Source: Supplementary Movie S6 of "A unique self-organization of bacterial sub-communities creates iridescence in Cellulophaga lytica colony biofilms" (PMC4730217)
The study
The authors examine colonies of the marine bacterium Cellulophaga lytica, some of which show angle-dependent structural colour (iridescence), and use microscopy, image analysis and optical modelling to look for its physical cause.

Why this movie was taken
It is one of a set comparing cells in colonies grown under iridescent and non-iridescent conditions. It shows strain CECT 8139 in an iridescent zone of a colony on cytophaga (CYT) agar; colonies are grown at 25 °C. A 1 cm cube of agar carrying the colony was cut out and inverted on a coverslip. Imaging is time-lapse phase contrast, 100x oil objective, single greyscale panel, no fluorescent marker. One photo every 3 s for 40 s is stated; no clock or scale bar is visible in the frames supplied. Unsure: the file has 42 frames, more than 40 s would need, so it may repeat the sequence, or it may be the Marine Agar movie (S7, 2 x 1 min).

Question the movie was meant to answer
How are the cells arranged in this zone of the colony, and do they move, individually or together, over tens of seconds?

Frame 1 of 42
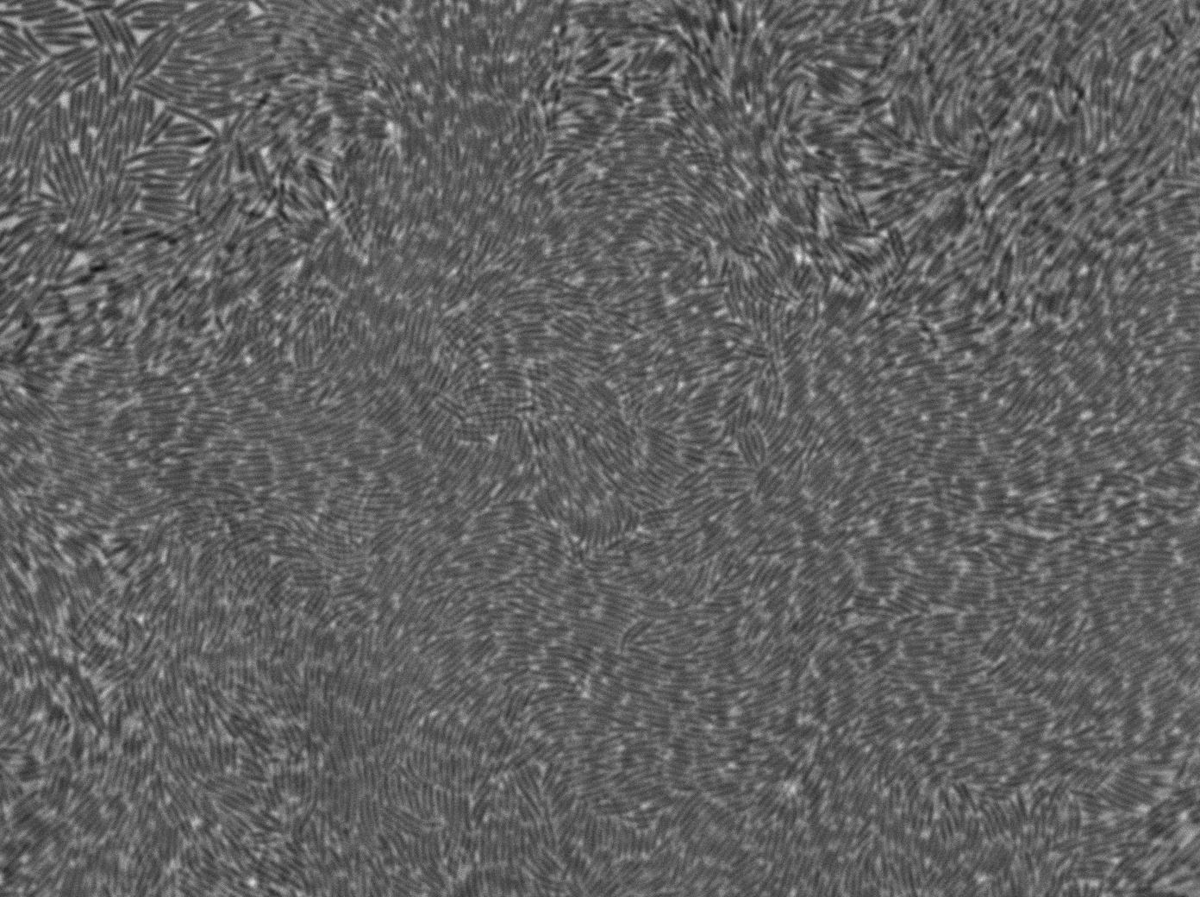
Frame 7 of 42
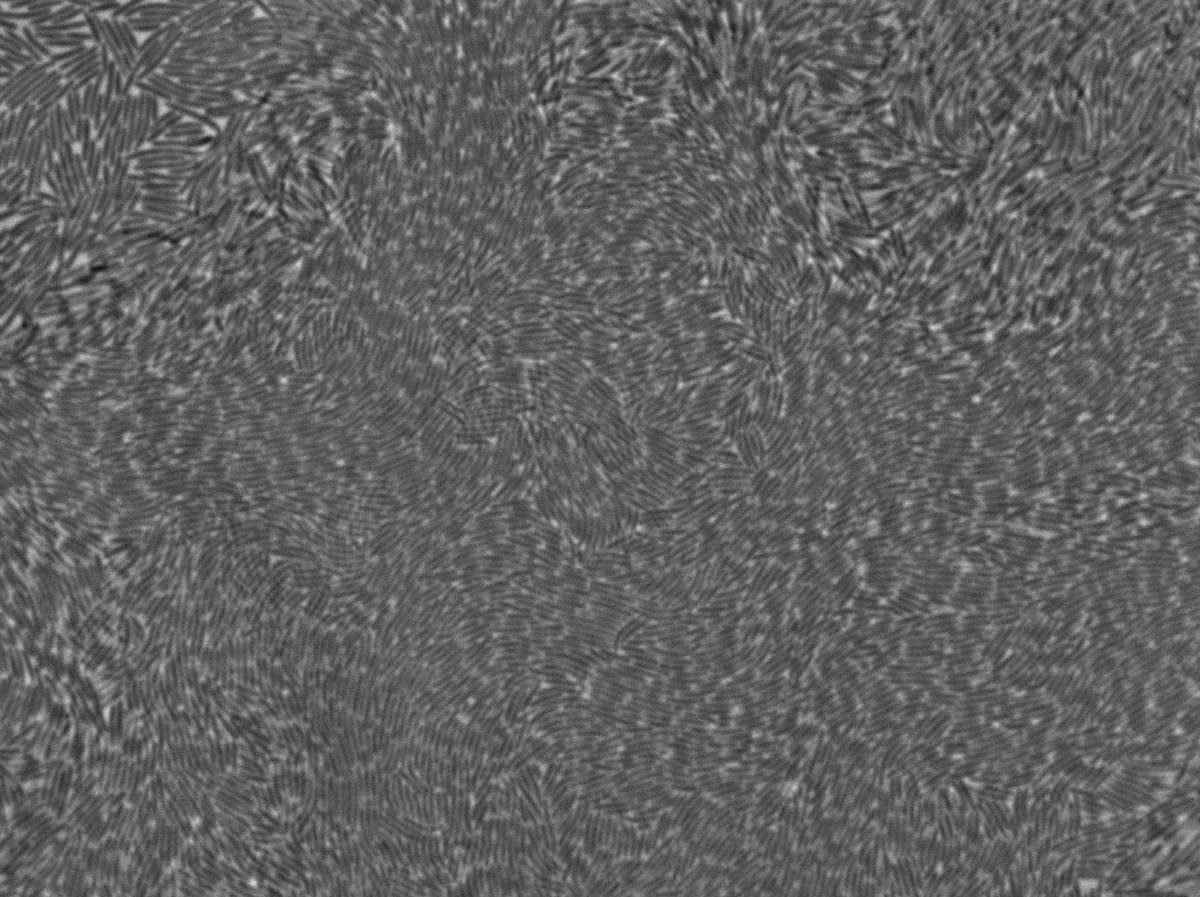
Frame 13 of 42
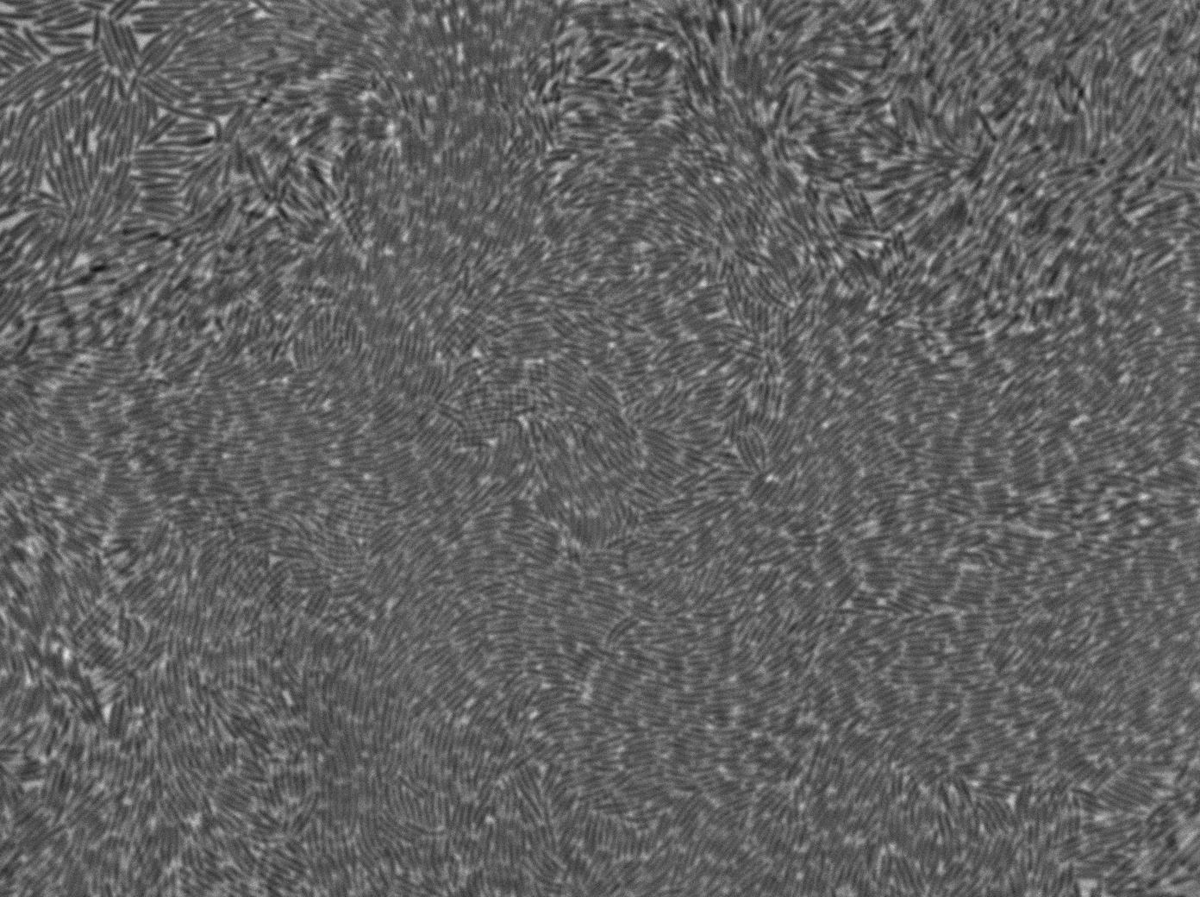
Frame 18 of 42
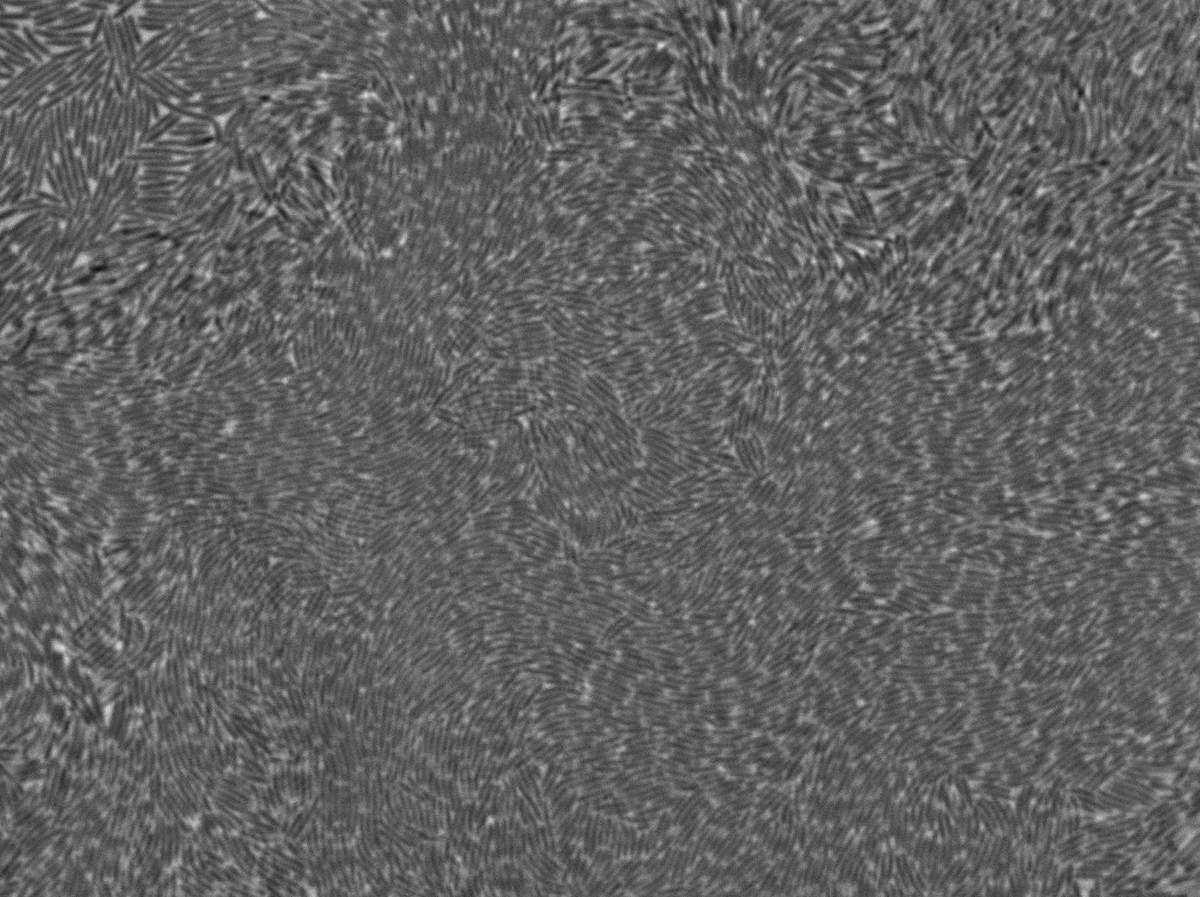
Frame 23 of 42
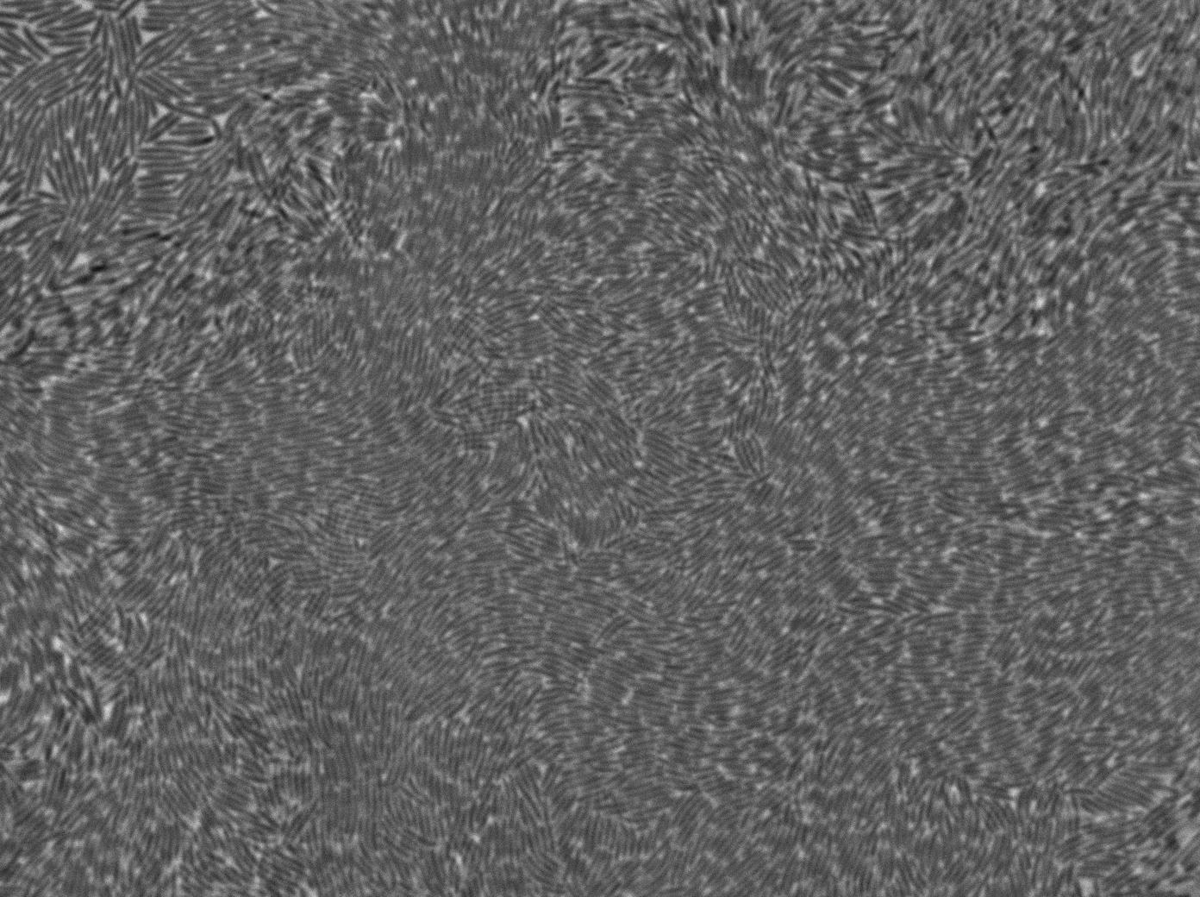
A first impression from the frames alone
Cells stream along persistent channels while the rod pattern they pass through stays almost unchanged. Seen in frames: rods in bands ten or more rods wide move lengthwise and without pause past anchored domains, two bands one way and one the opposite way, for a total of four to eight row spacings. The bends and domain borders change little. Established: an ordered array would normally be expected to lose order when it is sheared. Inference: because each rod follows the local director, cells can be exchanged without erasing the order, so the optical structure could be dynamic in its cells yet static in its pattern. Adhesin-driven gliding is the likely motor, but no motor is visible.

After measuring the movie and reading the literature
Opposing lanes of gliding bacteria keep their paths
In one movie of a dense, colour-producing colony of a marine bacterium, rods glide steadily along three fixed winding lanes, one running opposite to the others, and the broad pattern of rod directions hardly changes while the cells move several cell widths.

What could not be tested comes first: no killed or gliding-deficient cells of equal packing, no labelled cells and no colour recording exist here, so the motor, exchange of immediate neighbours and constancy of colour are open.

The first reader saw rods streaming along winding channels in a dense iridescent colony while the pattern stayed put. The streaming is real. In this one movie all three described lanes are found, mostly 100-140 pixels wide, with weaker side streams. Two run broadly leftward; the third runs the other way, with nearly still cells between it and its neighbour. None stops or reverses as a whole in any of 41 intervals, and cells advance 32-58 pixels, about four to eight row spacings. Drift is about one pixel. Motion lies within about 8 degrees of the rod axis in the fast lanes.

The fixed pattern is real at one scale. Smoothed over several rods, the direction map changes no more in the lanes than outside (4.4 and 4.1 degrees), and at bends a fixed map predicts the end of the movie far better than a map carried with the cells (4.9 against 15.9 degrees of error). At single-rod scale the two tie and the lanes change more than their surroundings; order in the lanes falls slightly.

Opposed streams occur in two of two other iridescent movies and in neither of two non-iridescent ones. The map stays mostly fixed on low-nutrient agar but is better described as carried with the cells in the first part of the marine-agar movie. Fixed tracks are therefore seen in two of three iridescent segments, not in all.

The likeliest cause is gliding along the local axis with locally shared direction. Opposed lanes and the silent controls argue against drying or squeezing, but do not exclude it. The premise that shear should destroy order is weak: sliding parallel to rods leaves direction, and in principle packing, intact. Cells move relative to lane borders, but adjacent rows slip by only about one row spacing, so immediate neighbours need not change (calculated).

The source paper mentions collective motion in iridescent conditions without measuring it. In 2012 the same group reported iridescence conserved during rapid movement, perhaps because cells follow exactly the same path. The movie gives cell-scale support to that conjecture; what is left as new is the measured antiparallel lanes and the fixed-versus-carried test. Sparse labelled cells with simultaneous reflected-colour imaging, and a gliding-deficient control, would decide.

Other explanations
1. Stage drift or focus artefact (<2%). For: focus differs across the field. Against: global drift about 1 px, and adjacent lanes go in opposite directions.

2. Passive flow from squeezing, drying or agar relaxation under the inverted block (about 15%). For: the block was cut and inverted on glass; fluid could run along aligned rods; flux is roughly even along lane B (about 73-107 px2/frame). Against: antiparallel lanes with still cells between, steady speed, and no lanes in 2 of 2 non-iridescent movies with the same mounting. Not excluded.

3. Rigid rafts carrying their own pattern (about 10% for S6; favoured in S7 part 1). Against in S6: 24 px smoothing, fixed 4.9 and carried 15.9 degrees; velocity profiles bell-shaped, not plug-like. For: the two tie at fine scale; S7 part 1 fixed 36.1, carried 18.9 degrees with fixed better at only 32% of points, though with about 17 px drift and defocus there.

4. A static upper or lower layer supplying the unchanged pattern while one layer moves (about 15%, could contribute). Against: texture at a fixed place decorrelates fully in bands (r about 0 by 15 frames). Depth cannot be resolved.

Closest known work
NEAREST: PMC3531331 (opened, passages), Kientz 2012, same strain and group. Reports movement as single cells and coordinated groups, reversals, collective motion in a phase-contrast movie, a spontaneous gliding-impaired mutant, and for strain DSM 2040 that iridescence 'was conserved even with rapid micro-colony movement', suggesting an ordered structure continuously formed 'if the cells follow the exact same path'. That is essentially the reader's idea, as a colony-scale conjecture. Left as new: measured antiparallel lanes and the fixed-against-carried director test, in one movie.
PMC4730217 (opened): source; collective motion in words only.
PMC10425352 (opened, passages): iridescent C. lytica, fixed confocal; infers alignment from 'a directional flow of cells'; no live flow in the passages read.
PMC12376047 (opened, passages): C. lytica basal layers carry another bacterium; domains and optics, no lane map found.
PMC7784876 (opened, passages): Flavobacterium IR1 flows round objects; colony scale.
PMC11754464 (not opened; abstract opening only): Myxococcus local polar order on nematic order in dense layers; similar behaviour, not a photonic colony.
PMC8481357 (not opened): moving F. johnsoniae microcolonies; different geometry.

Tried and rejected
First row-spacing estimate (about 19 px) hit the lower frequency limit and was redone. The first director test without extra smoothing barely separated fixed from carried patterns (10.5 against 11.5 degrees), so scale was varied afterwards; all scales are reported, and the 24 px choice is therefore post hoc. S8 in full (where predictions differ >15 degrees): frame 10, fixed 15.1, carried 3.1 (17 points, against); frame 20, 3.9 against 17.8 (78% fixed better); frame 37, 8.3 against 14.8 (63%). S7 part 1: 28.1/18.8, 27.3/18.4, 36.1/18.9, all against a fixed pattern. First control run gave no output; split and rerun. S10 jumps around frames 11-13, so only frames 1-10 and 28-40 were used. In S9/S10 the numeric speeds include cell-free background noise; absence rests on the near-zero cell layer in the maps and on the persistent fraction (0.002-0.009 against 0.304 in S8). S10 late frames show weak slow drift in the cell layer. S7 part 2 (consecutive r about 0.2) gave unreliable flow. Individual cells were not tracked.

